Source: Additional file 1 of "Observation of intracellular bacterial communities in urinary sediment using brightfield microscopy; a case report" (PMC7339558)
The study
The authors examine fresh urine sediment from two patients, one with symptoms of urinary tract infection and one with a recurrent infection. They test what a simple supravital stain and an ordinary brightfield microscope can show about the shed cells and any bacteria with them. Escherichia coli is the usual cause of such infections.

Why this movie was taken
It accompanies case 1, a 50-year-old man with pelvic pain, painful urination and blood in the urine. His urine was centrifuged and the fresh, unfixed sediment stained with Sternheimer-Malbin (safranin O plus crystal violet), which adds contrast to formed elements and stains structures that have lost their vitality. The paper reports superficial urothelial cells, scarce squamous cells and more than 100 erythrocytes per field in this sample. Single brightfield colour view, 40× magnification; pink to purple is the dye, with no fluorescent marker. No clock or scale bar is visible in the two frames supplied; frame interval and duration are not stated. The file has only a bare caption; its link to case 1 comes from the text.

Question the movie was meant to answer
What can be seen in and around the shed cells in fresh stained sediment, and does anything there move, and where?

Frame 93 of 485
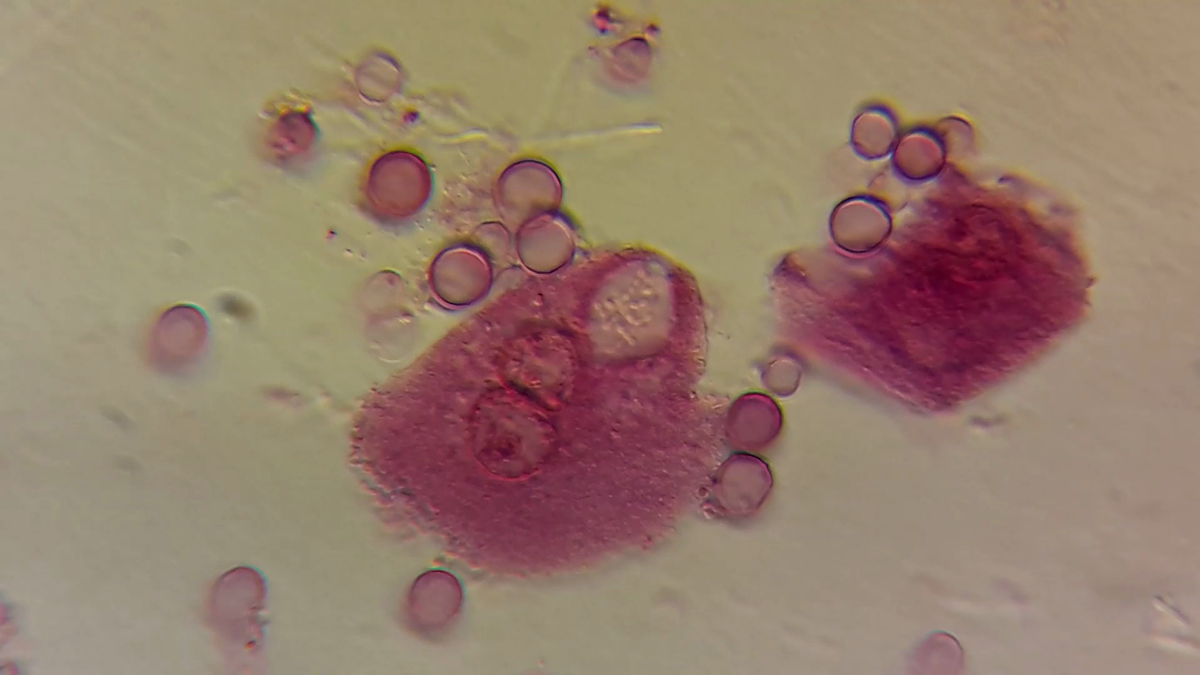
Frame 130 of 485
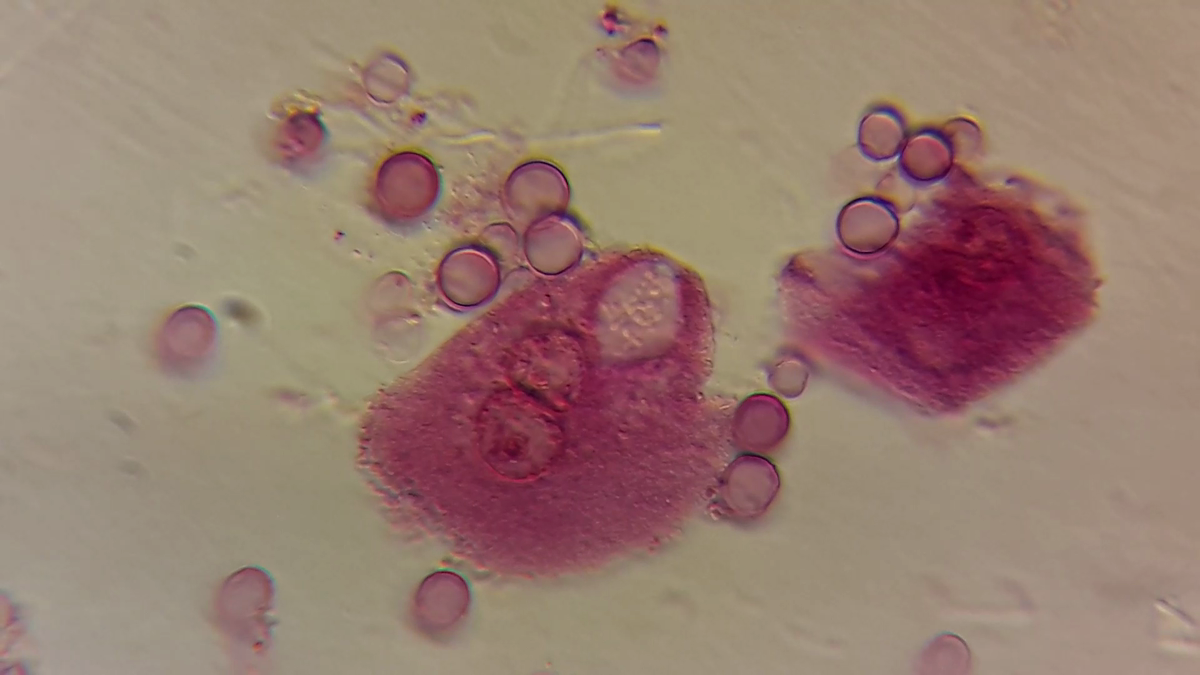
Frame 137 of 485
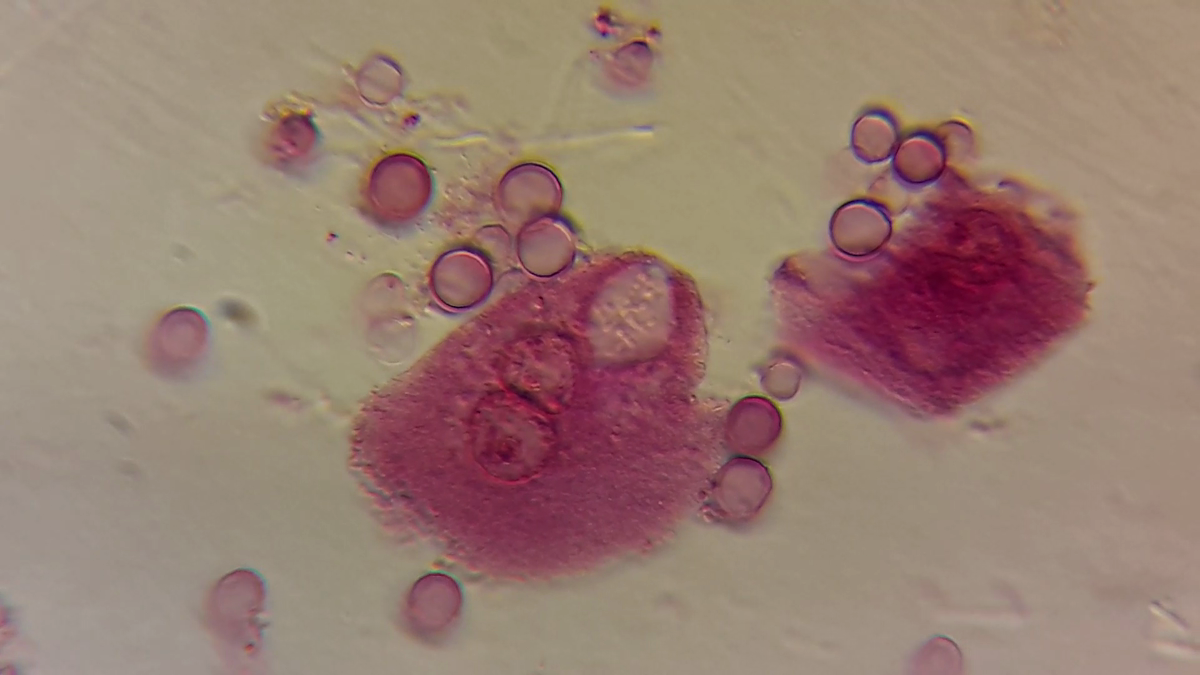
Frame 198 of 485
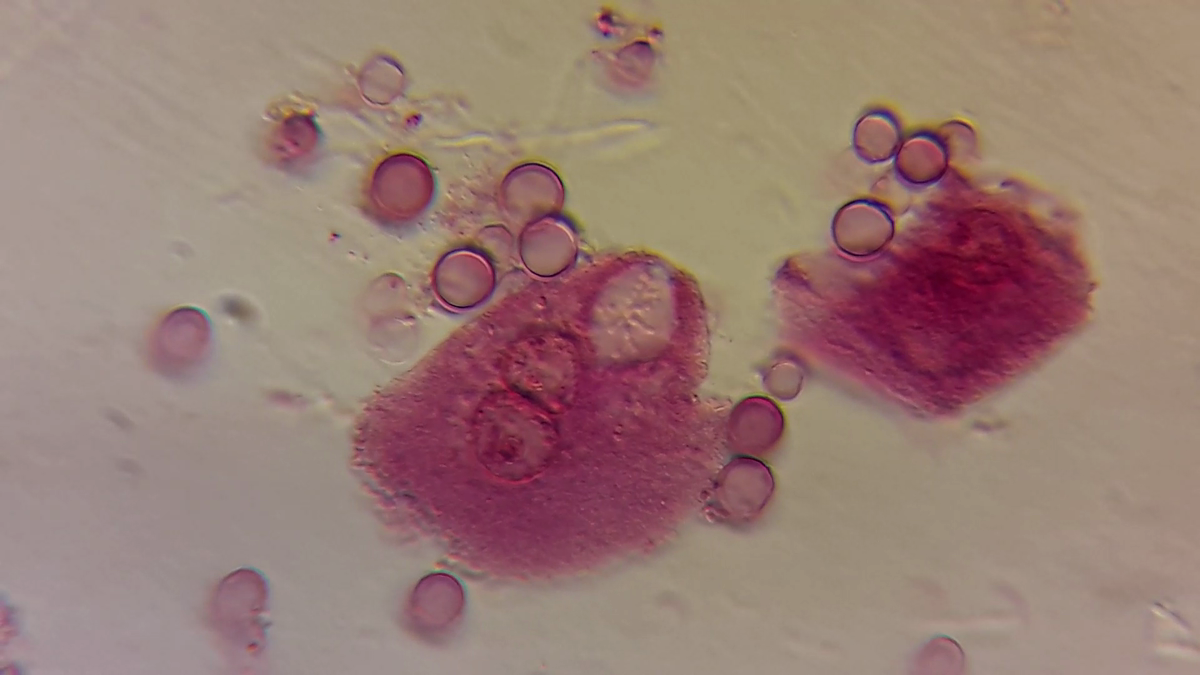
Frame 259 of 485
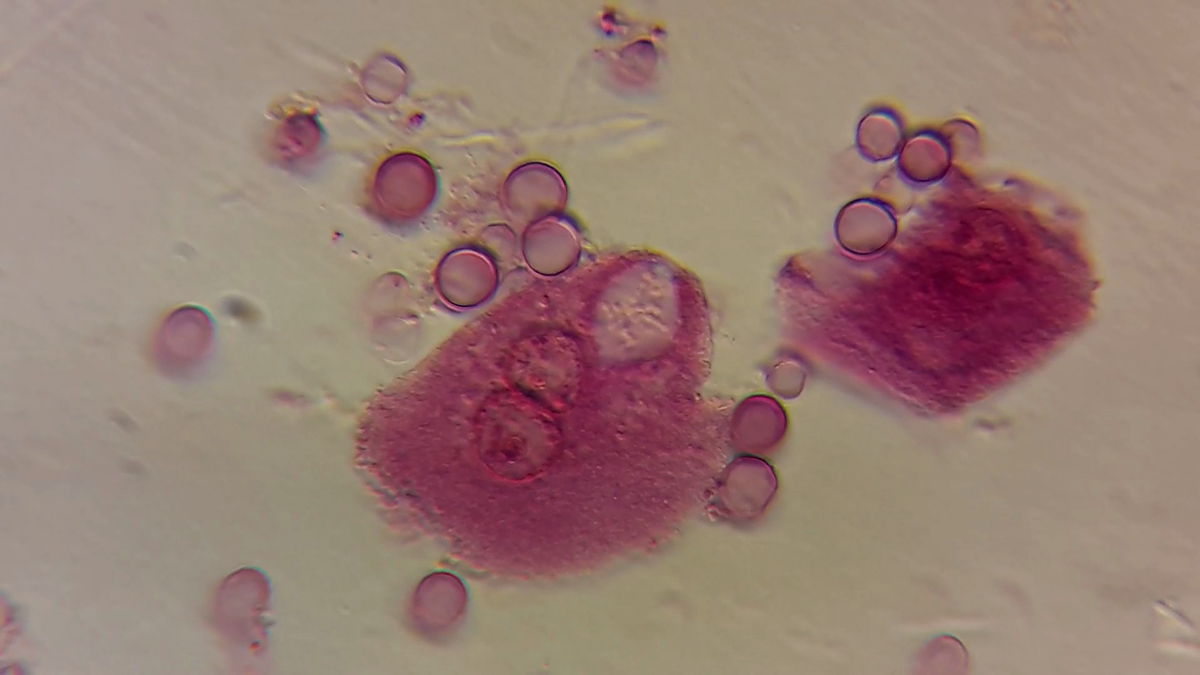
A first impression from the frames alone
The recurring curved, hooked and straight lines may be one flexible chain or filament. Seen: a curved line (93), a partly ring-like hook (130), a slanting line (137), a beaded line (198), a line about 6 µm long by the erythrocyte ruler (259 to about 320), then a bent line and arch (353 to 429). Independent grains would not be expected to line up so often. Inference: a persistent connected object may be bending and tilting in and out of focus. Known: uropathogenic E. coli can filament during bladder cell infection. Rods joined end to end, a beaded mucus or membrane thread, or chance alignment remain possible.

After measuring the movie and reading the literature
One kinking line inside a shed bladder cell
In one clear pocket of one shed bladder cell, a thin line about 5 µm long persists for many video frames, bends at a sharp kink rather than a smooth curve and later appears as two pieces, so it looks more like short bacterial rods touching or joined than one flexible filament, although no joint could be seen directly.

Three things could not be tested: whether the rods are physically joined, whether a septum exists, and whether they propel themselves. There is one movie, one cell, one right-hand line, no clock and no dye.

The clear pocket in this shed, binucleate umbrella cell contains rods and grains that move while the surrounding cytoplasm stays still once stage drift is removed. The first reader's lines are really there. They are not one object: a lower rod is present from frame 1 and the right-hand line is separate. The right-hand line reaches at least 32 px in 104 of 167 frames from 254 to 420 and is about 41-43 px, roughly 5 µm, when best seen. Randomly placed rods at matched density reach 32 px in 19% and 40 px in 8% of synthetic frames, so chance alone is a weak but live rival.

The single flexible filament fares less well. In 64 of 69 clearly bent frames two straight arms fit better than a smooth arc; the same test calls only 19 of 150 synthetic arcs hinged and recognises 146 of 150 synthetic hinges. Just before the line appears, two dots lie in its place in 14 of 14 frames (239-252), though that detector also fires in some line-stage frames. The upper arm and corner piece form one ridge in 71 of 86 frames (335-420) and in none of the next 40, when both are still seen separately in 37. Visible length falls from about 42 to 11-13 px.

Several results speak against a neat pair of equal cells. The kink lies in the middle third in only 26 of 69 bent frames. The link is already missing in 15 of 86 earlier frames. Length varies by 23% and with threshold. Tilt and defocus could account for some of the shortening and for the final loss of the link.

Rods touching or joined at their ends remain the best reading, at about 65%; chance contact 18%, single filament 11%. Measured E. coli filaments behave as elastic rods that flow must bend, which argues against soft folding by inference only. A wall fold is unlikely, because the corner band arrives and fades while cytoplasm sharpness is stable.

The paper already reports moving short rods in this endosome and long forms in the sediment. Bent intracellular filaments are known from a bladder-chip. What is left is a small detail: one kinking, later separated line in one vacuole.

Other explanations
1. Chance contact or overlap of unconnected rods (about 18%). For: matched random rods reach 40 px in 8% (denser: 17%) of synthetic frames; link absent in 15 of 86 frames before the separation. Against: link present in 71 of 86 frames while the line swings.

2. One continuous flexible filament, 5-6 µm (about 11%). For: smooth or straight stretches (12 of 104 frames); long rods outside the cell in this urine (Fig. 1C); tilt could shorten it. Against: 64 of 69 bent frames favour a kink over an arc; ridge splits for good after 420; E. coli filaments behaved as elastic rods bent by applied flow, so repeated sharp folding without strong force is unexpected (inference; no force measured here). A filament with one constriction cannot be excluded.

3. Mucus or membrane thread, or wall fold (about 5%). For: the right-hand end lies at the wall, with little row movement in 335-420 (SD 1.2 px), and a faint arch along the lower wall is visible in that period. Against: corner band nearly absent before 254 (ridge fraction 0.01-0.07) and 0.37-0.39 in 349-420, while cytoplasm sharpness stayed 1.73-1.94.

4. Compression, sharpening or registration artefact (about 1%). For: oversharpened video, duplicate frames. Against: cytoplasm in the same crop is steady; motion is confined to the compartment.

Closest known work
Nearest: PMC7339558 (opened), the source itself: moving short rods in this endosome. Left as new: one line of rods kinking and separating.

PMC8354636 (passages opened): time-lapse of filamentous UPEC growing inside bladder-chip cells, bending when restricted by cell volume, then dividing. Same: bent elongated E. coli inside a bladder cell. Differs: growth in a lab model, versus short-term wobble in a shed cell.

PMC11960099 (passages opened): same stain and 40× microscopy of E. coli UTI sediment, scoring adherent, clustered and filamentous forms. Differs: stills.

PMC10631729 (passages opened): rods of about 1-2 µm and filaments of about 8-10 µm in a urothelial model; chaining common (abstract ties it to Gram-positives). Our roughly 5 µm line lies between.

PMC9714745 (passages opened): review of filamentation and of motile rods at late stages.

PMC3879274 (passages opened): bending of filamentous E. coli by flow.

PMC11181538 (passages opened): intracellular bacteria in human urine cells; nothing on motion or filaments in the passages returned.

PMC12407437 (not opened; abstract opening only): rods becoming coccoid by division inside host cells.

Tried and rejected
Contour length alone as proof of one object: threshold-dependent and merges with grains. Left-hand grain region as control (medians about 18-25 px versus about 29-50 px on the right): a different area, illustrative only. Low-density synthetic rods made chance look negligible; the matched-density figures are used instead. Colour difference between arms as a depth cue: the measured difference was mainly brightness, dropped. My earlier statement that the kink sits near mid-length failed over all bent frames (26 of 69) and is withdrawn. Two-dot detector found to be non-specific. Separate pieces at 461-485 not counted, since the corner signal is near background. One call failed on an unsupported option, one lost its last plot.

